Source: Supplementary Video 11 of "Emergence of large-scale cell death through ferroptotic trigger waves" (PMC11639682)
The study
The authors film cell death across populations of cultured human cells and in developing chicken limbs, and test what role ferroptosis, an iron- and lipid-peroxidation-dependent form of death, plays in it.

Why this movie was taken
It is one of the recordings of natural cell death in limbs kept alive outside the embryo. A chicken hindlimb was dissected at stage HH31, held at its far proximal end and cultured with the nuclear dye siR-DNA. No death inducer is mentioned. Dye fluorescence is shown from blue/cyan to white; an increase is used as the cell death readout. The methods give one image every 1.5 h, at 35 °C, on a confocal or widefield microscope. The printed clock reads 0.0 h in the first frame and 45.4 h in the last. A red line, probably the limb margin, is drawn in the first frame; the last has a dashed box with an enlarged inset. It is unsure whether the view or limb changes during the file. Scale bars 200 µm.

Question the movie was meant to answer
Where and when does cell death appear in the cultured limb, and how does its distribution change over time?

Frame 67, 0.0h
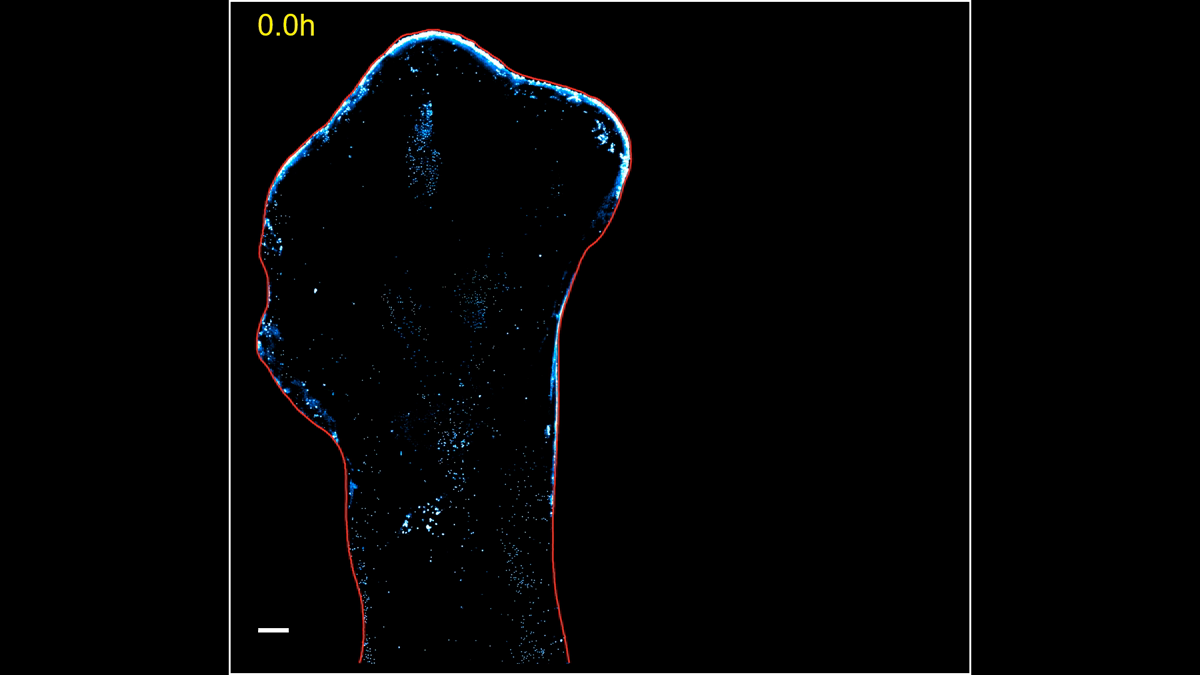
The HH31 chick hindlimb is an organ still being sculpted. Digit rays condense as cartilage within a footplate joined by interdigital mesenchyme, while muscle, tendon, nerves and vessels take shape in the shank, all wrapped in ectoderm. Growth and patterning are balanced by removal of cells. In other work, interdigital mesenchyme is cleared by apoptosis accompanied by cell senescence (PMC4694067), and dying cells also appear in other remodelling limb tissues. This culture asks where the limb kills its own cells without an added inducer, and whether death stays scattered or spreads through neighbours, as lipid peroxidation might allow in ferroptosis. siR-DNA binds DNA and also enters living cells (PMC4600740), so a rise does not require a broken membrane; it probably reflects condensed chromatin or easier dye entry into failing cells, and it cannot by itself identify the death pathway.

At 0 h the limb shows scattered, regional signal and no broad death zone. Ectoderm along the scalloped distal margin is brightest, perhaps from dying ridge cells, but surface cells also meet the dye first. Inside, punctate nuclei form a streak behind the most prominent digit tip, sparse patches in the central foot and shank, and a small bright cluster in the shank. Most of the interior is dark, including much of the tissue between digits. One frame cannot separate ongoing death from baseline staining or dissection damage; later increases will.

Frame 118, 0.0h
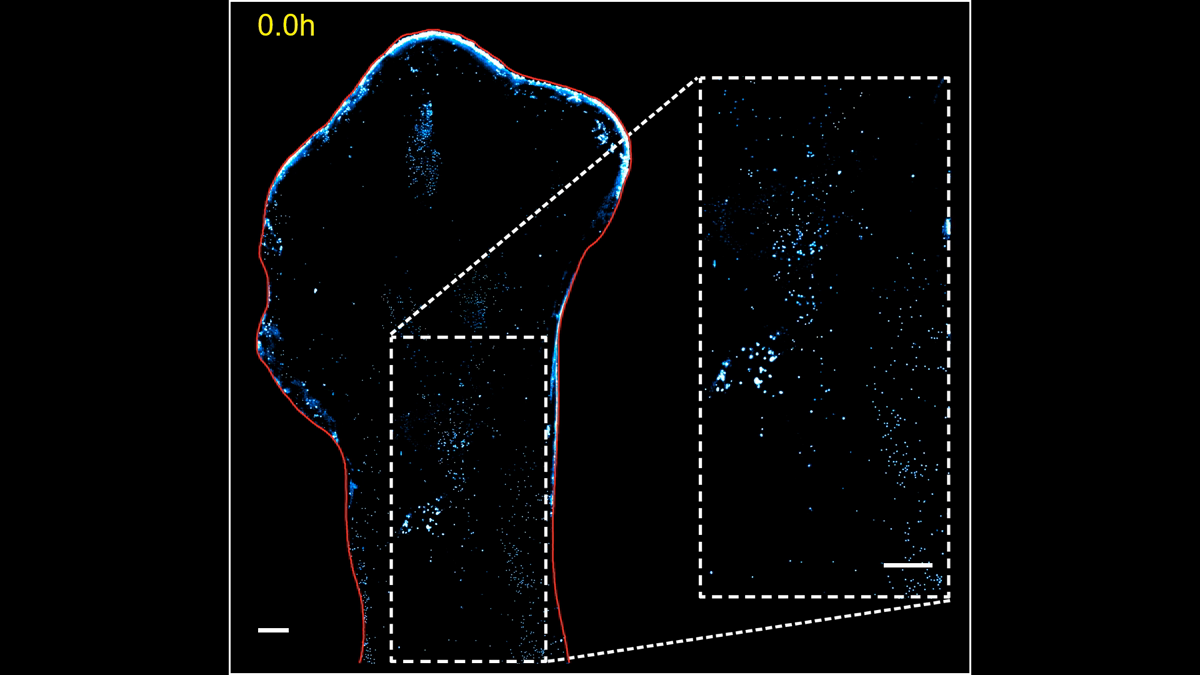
The limb has not changed: the clock still reads 0.0 h and the same nuclei are labelled in the same places, so no death has begun or spread in this interval. The enlargement of the shank does show its starting state better.

Two kinds of labelling are present in the shank. A small cluster, roughly 300 µm across, holds bright spots, some fused into clumps larger than one nucleus. These could be several dying cells lying together, or debris gathered inside phagocytes. Elsewhere, dimmer separate spots about the size of single nuclei form a loose central patch and a band running along one side of the shank. That lengthwise arrangement suggests cells following a tissue such as developing muscle or connective tissue, though no marker here identifies it. Between them lies mostly unlabelled tissue, against which any later spread from the cluster or the band can be judged.

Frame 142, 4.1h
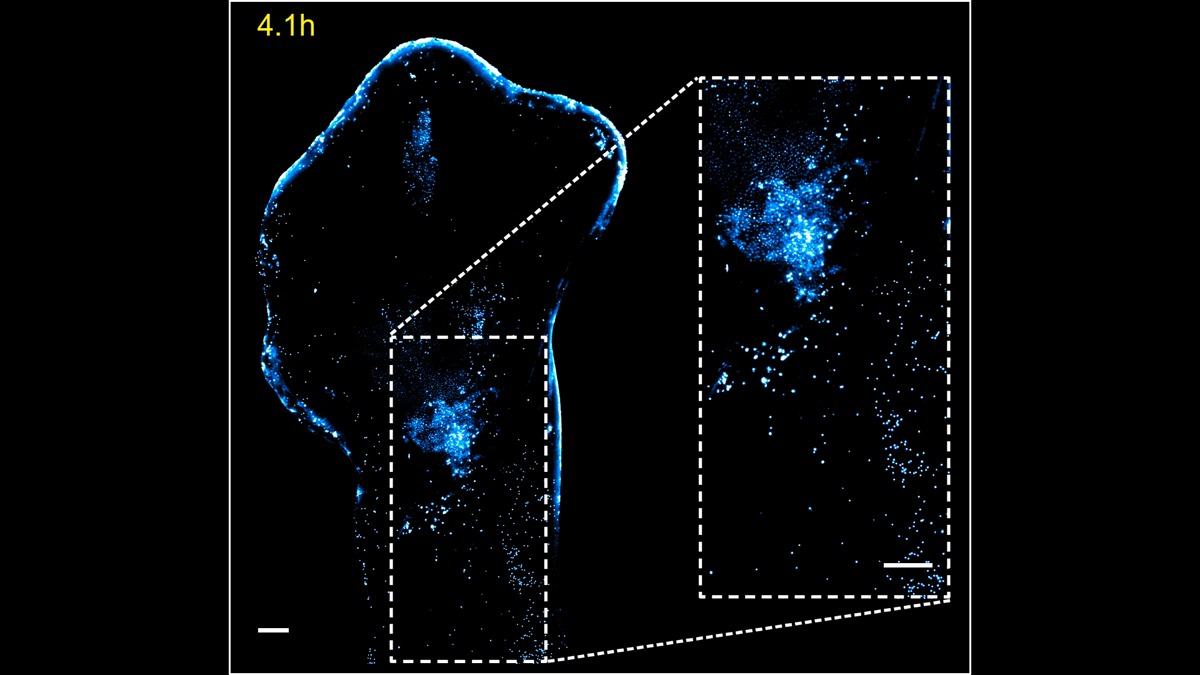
Cells in the distal shank are now dying together as a coherent zone. It arises around the loose central patch, while the bright clumped cluster just proximal to it and the lengthwise band recruit no new nuclei, so the most conspicuous early debris was not the seed. By 1.4 h dim nuclei have appeared between the original spots, and by 2.7 h they form a dense patch about 500 µm across. From then to 4.1 h the patch mainly brightens within much the same outline, while a carpet of faint, evenly spaced nuclei lights up on its footward side, a few hundred micrometres beyond it. A loose group of nuclei beside the ankle is also starting to fill in, with little labelling between it and the patch.

This bright core with a dimmer, later fringe suggests that death recruits neighbours distally, possibly through spreading lipid peroxidation. A timed wave of independent deaths, or hypoxia deep in the explant, could look similar. The band and digit streak hold roughly the same nuclei but brighten, so some general dye uptake or further condensation is possible; it would not explain why so many previously dark nuclei light up in these particular places.

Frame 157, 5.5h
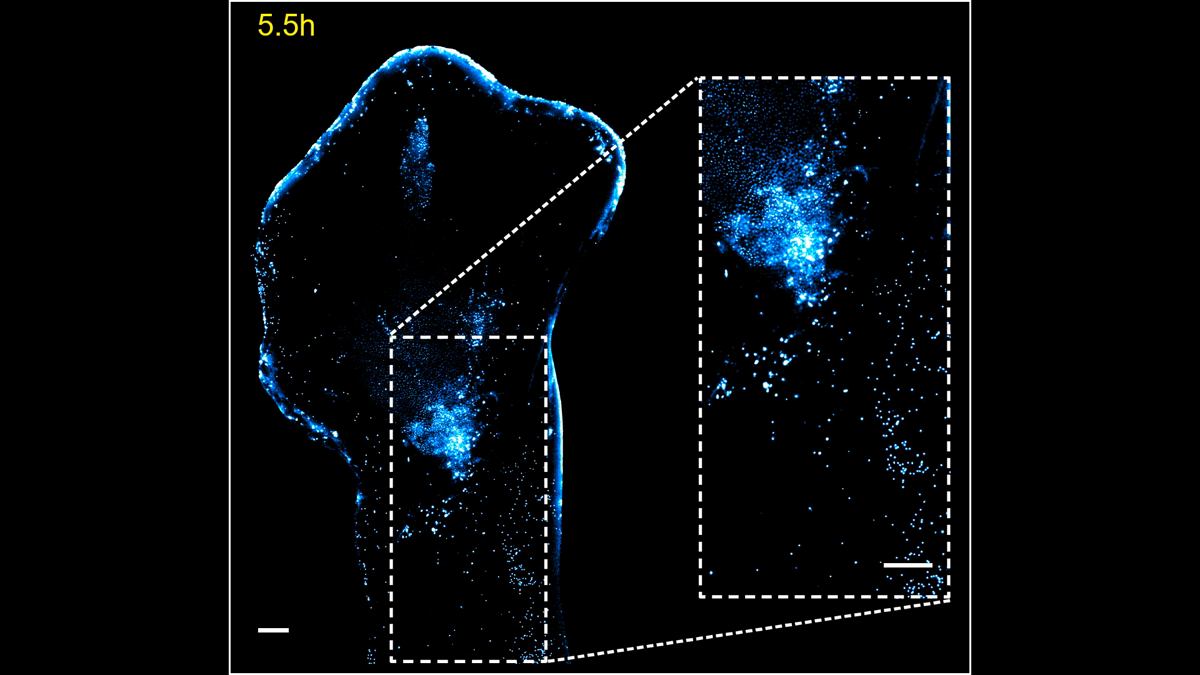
Death in the distal shank is advancing toward the foot through nearly every nucleus in its path. The carpet that was faint at 4.1 h is brighter and now bridges to the core, while a new set of dim, evenly spaced nuclei has appeared beyond it, toward the ankle. The faint leading edge moved very roughly 150-200 µm in this single 1.4 h step after allowing for the foot's shift, or about 2 µm per minute. So many neighbours labelling in order favours a signal relayed from cell to cell, probably lipid peroxidation, though a timed gradient of independent deaths is not excluded.

The loose group beside the ankle is now a dense patch, while the narrow strip of tissue between it and the core still holds only scattered nuclei. It therefore looks like a second site of death rather than an arm of the first.

The core brightens, most strongly near its proximal end, yet its proximal border holds and the clumped debris and lengthwise band beyond it recruit no neighbours. Those tissues may resist the signal or be separated by a boundary. The digit streak brightens by about a quarter without enlarging into a new zone.

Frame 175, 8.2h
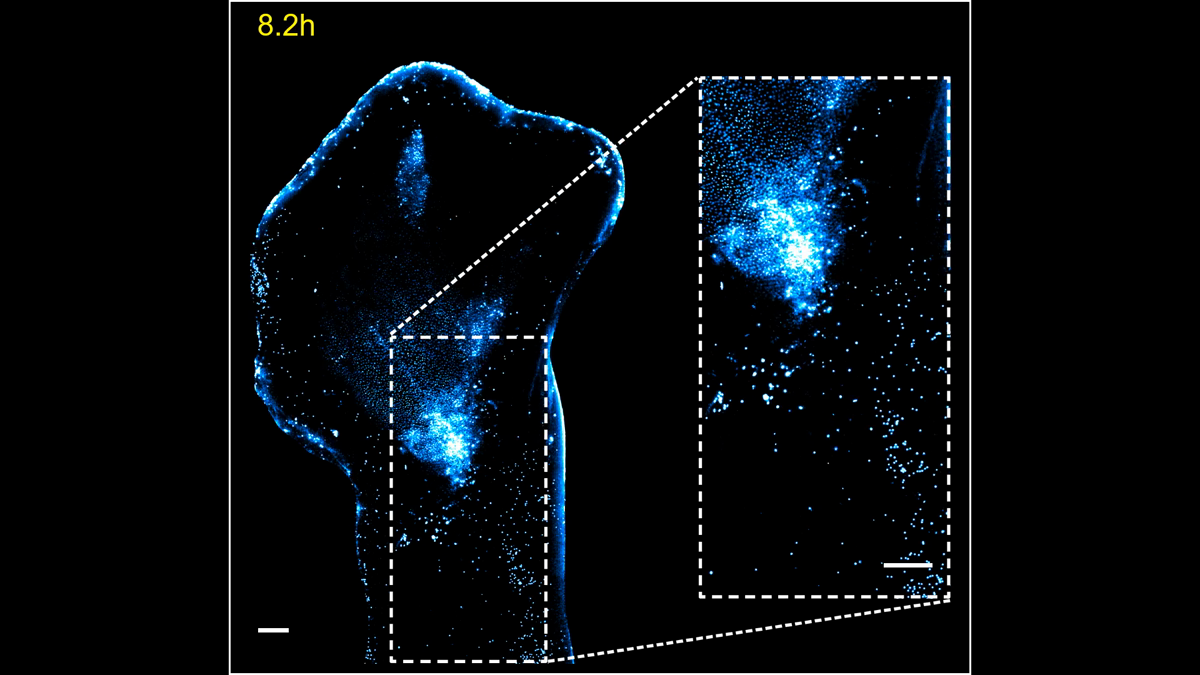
Death is now crossing the ankle into the foot and fanning out as it goes. Between 5.5 and 8.2 h the dense carpet gains very roughly 300-400 µm distally after allowing for the foot's drift, about 2 µm per minute, and it widens toward one side of the foot. Ahead of it, sparse and very faint nuclei already dot the central foot almost as far as the digit streak. The leading edge is therefore graded rather than sharp: a few cells label far in front and their neighbours fill in later. The steady pace of the dense part fits a relayed signal better than a diffusing one, which should slow with distance, but the early scattered cells suggest that some tissue ahead is starting to die on its own schedule.

The cells do not all respond equally. The dense patch beside the ankle lengthens and stays brighter than its surroundings, and only now does a thin labelled strip begin to link it to the core. Filling before the link formed makes it more likely a second focus than a sensitive tissue reached along that strip, although the dim carpet beside it, or cells at another depth, could have carried a signal.

The clumped debris and the shank band proximal to the core recruit no neighbours; the debris shifts with the tissue, and the proximal boundary still holds.

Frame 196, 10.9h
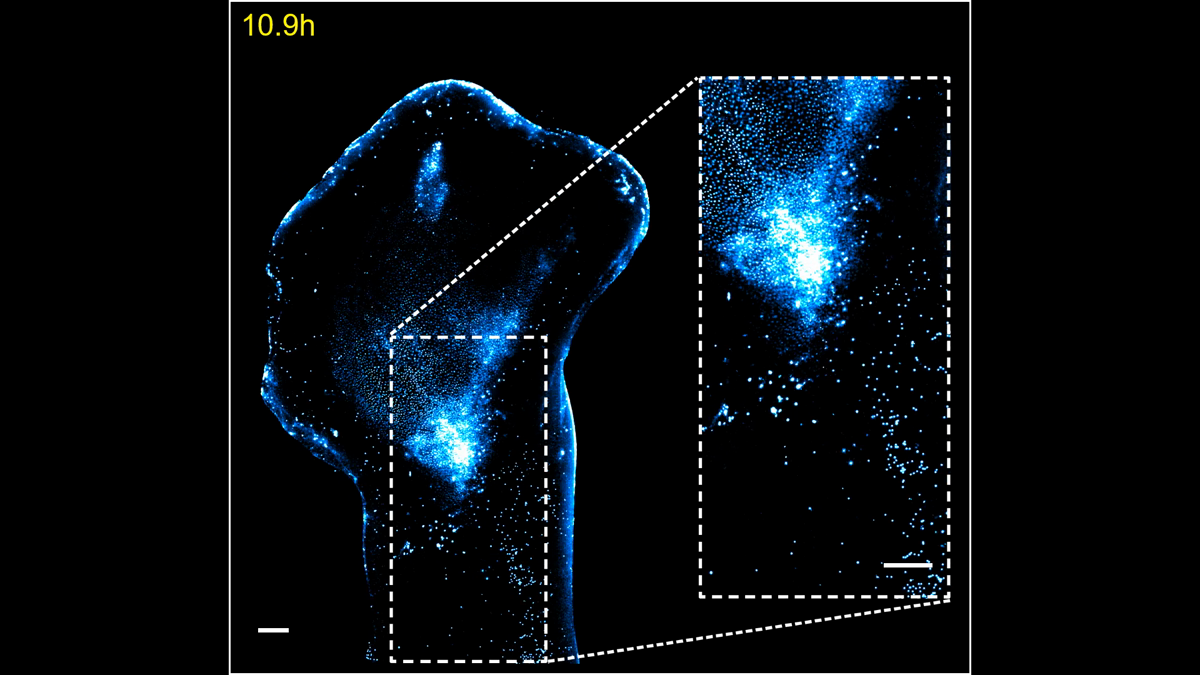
Death is now filling particular tissue as well as spreading as a sheet. The patch beside the ankle joins the core in a continuous band and sends a narrow strip toward the digit on that side, some 500 µm past its former edge after allowing for the foot's shift. The strip is patchy: small faint groups of nuclei stand ahead of the patch first, and the gap then partly fills. Cells of one lineage, perhaps developing tendon, muscle or digit-associated mesenchyme, may relay the signal better or die more readily. Isolated groups ahead, like the separate ankle patch, weaken a strict neighbour-to-neighbour relay from one origin, although links outside the focal plane could exist.

In the central foot the carpet gains density, and by 9.6 h its sparse outer nuclei reach the base of the digit streak, which itself keeps brightening. Proximally, a short taper of dim nuclei extends roughly 100 µm beyond the core, so the boundary I described slows death rather than blocking it completely. The clumped debris and shank band still recruit no obvious neighbours.

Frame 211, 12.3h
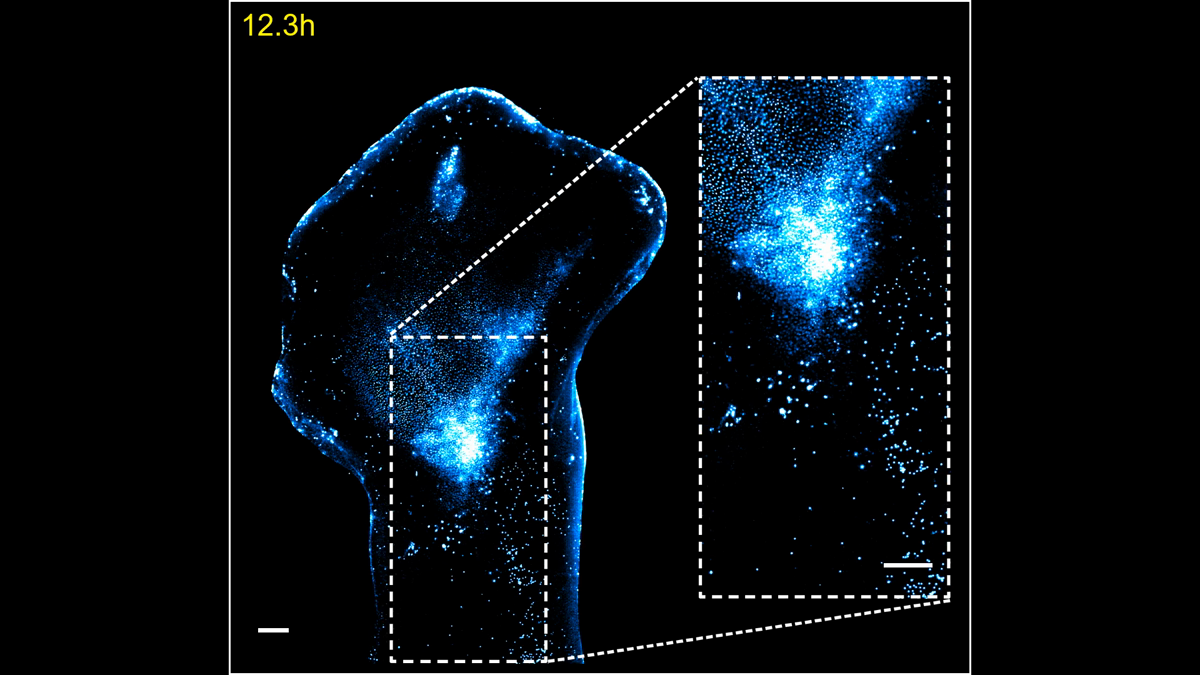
Death is now filling in territory it has already reached more than it is taking new ground. After allowing for the foot's shift of roughly 100 µm, the strip's tip toward the digit has hardly moved. The faint groups of nuclei behind it have brightened and joined into a more continuous track. The central carpet holds about as many labelled nuclei as before and only brightens slightly, with no clear advance at its sparse edge near the digit streak. This pause weakens the case for a constant-speed relay: the signal may be fading, or it may have met tissue whose cells resist it better.

Proximally, the taper of dim nuclei broadens into a fringe around the core's end, so death is creeping into the shank slowly, while the clumped debris and shank band still recruit no obvious neighbours.

Between the core, ankle patch and carpet, an oval of cells remains dimmer although labelled tissue flanks it. It could be cartilage that resists death or takes up less dye, or tissue lying out of focus.

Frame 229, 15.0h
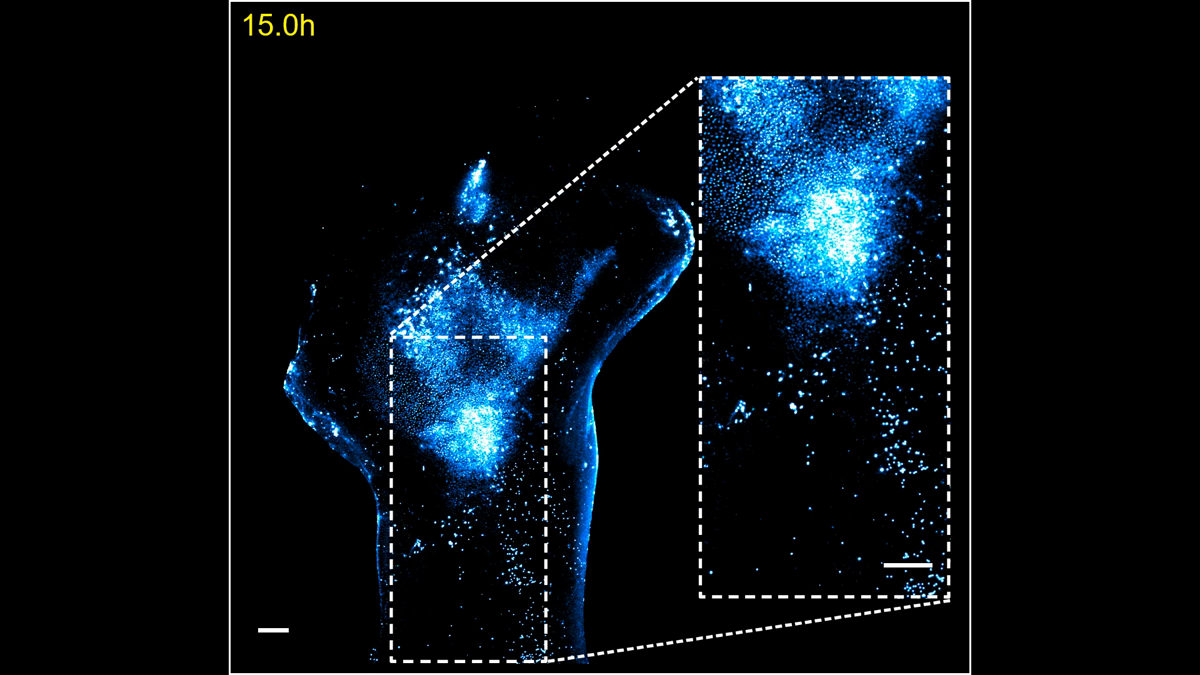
Death in the central foot appears to be intensifying, but the foot is also tilting through the focal plane, so not all of this gain can be counted as new death. The distal ectoderm drops out progressively over 2.7 h, while the shank cluster and band stay sharp. A different depth of footplate is therefore probably in view.

By 13.7 h the carpet has brightened opposite the ankle patch. By 15.0 h a dense arc joins the two around the distal side of the dim oval. Coarse, clumped spots also appear toward the digit streak. They may be fused debris or debris-filled phagocytes, either newly formed or already present at another depth.

The core, where focus is steadier, brightens and broadens modestly, so death there is probably still deepening. The digit-directed strip brightens too, but its tip merely moves with the foot, which extends the pause. The oval stays dimmer amid brighter neighbours, consistent with resistant or poorly stained cartilage.

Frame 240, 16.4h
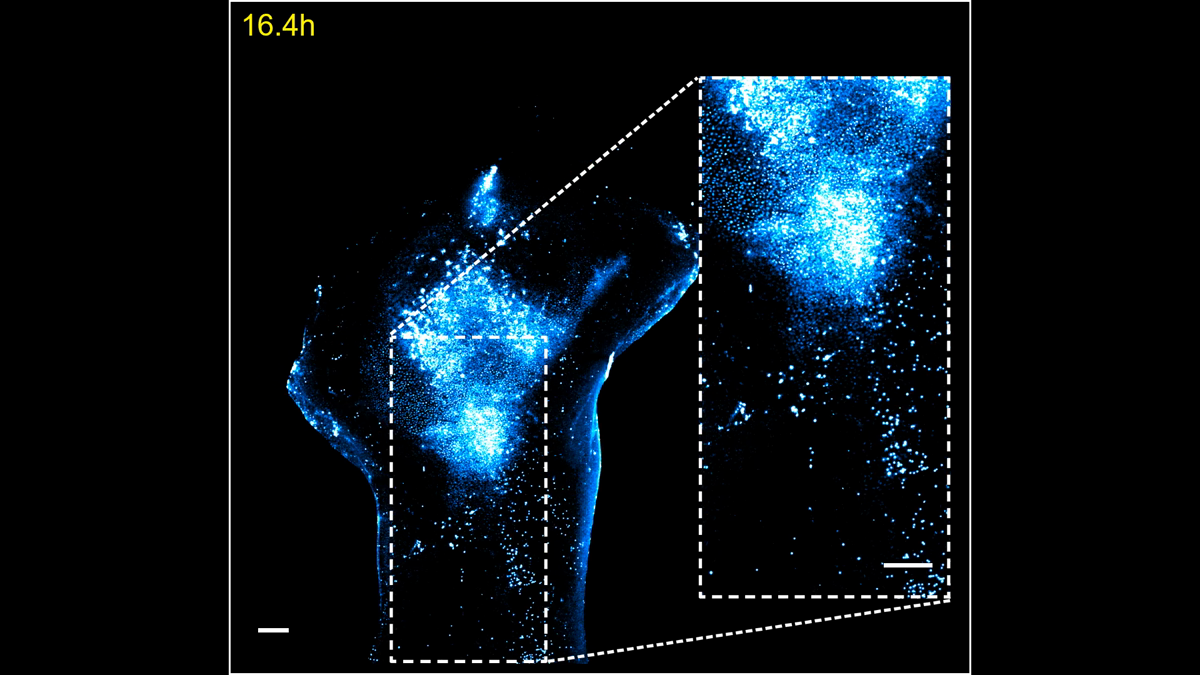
Cells across the central foot are moving into a later, more intense stage of labelling, without the dead zone taking much new ground. The arc around the oval, together with the carpet and ankle patch it joins, brightens sharply and turns coarse and clumped. Nuclei in this foot tissue probably first label faintly, then brighten hours later as chromatin condenses or membranes fail further; clumping could also reflect phagocytes gathering debris.

The foot is still shifting by roughly 100 µm and bending at the ankle, so focus may exaggerate the gain. Focus or dye loading alone fits poorly, however, because the core changes little and the carpet's outer flank keeps its fine, dim nuclei.

The oval also gains labelled nuclei, though it remains dimmer than the arc, so its cells now look delayed rather than fully resistant. The digit-directed strip moves only with the foot, and the proximal fringe thickens slightly. The clumped debris recruits no obvious neighbours, but a few very faint, fine nuclei now appear beside the brightest part of the shank band and just proximal to it, well beyond the fringe. They may be the first new deaths there, or nuclei brought into focus.

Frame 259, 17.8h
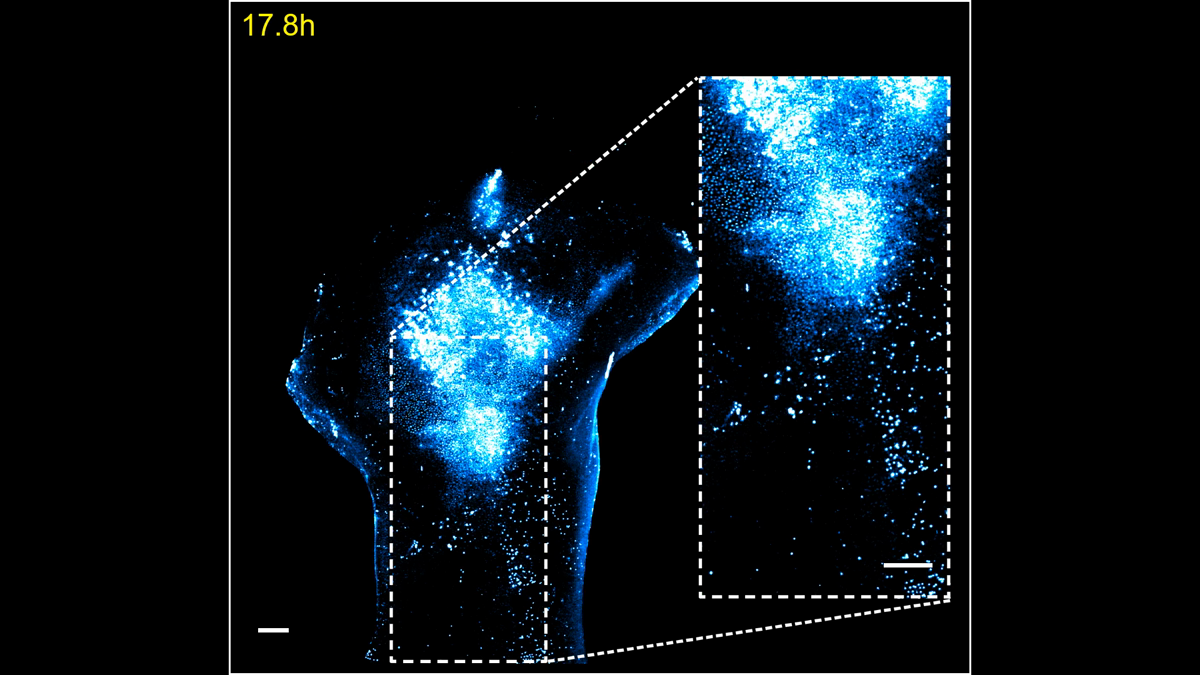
Cells in the central foot keep moving into the intense stage of labelling, while the dense dead zone gains little ground. The arc and ankle patch are now almost uniformly bright, with coarse clumps out to the side facing the digit streak. The shank core gains only slightly, and its brightest part looks a little more diffuse, so cells recruited later are catching up with the earliest dead cells. Display saturation in the core is still limited and hides little of the difference.

The oval brightens markedly but remains dimmer than the tissue around it, so its cells are labelling late. The carpet's outer flank also keeps separate, fine nuclei, which means cells labelled hours ago need not progress to the intense stage.

Faint, scattered nuclei multiply in the distal foot between the digit streak and the neighbouring digit. They could be new deaths ahead of the zone, but the foot is still shifting and this may be a different depth. The digit-directed strip dims slightly without extending. In the shank, the very faint nuclei beside and proximal to the band's brightest group persist, which favours slow new death there over a focus flicker; the clumped debris shows no clear change.

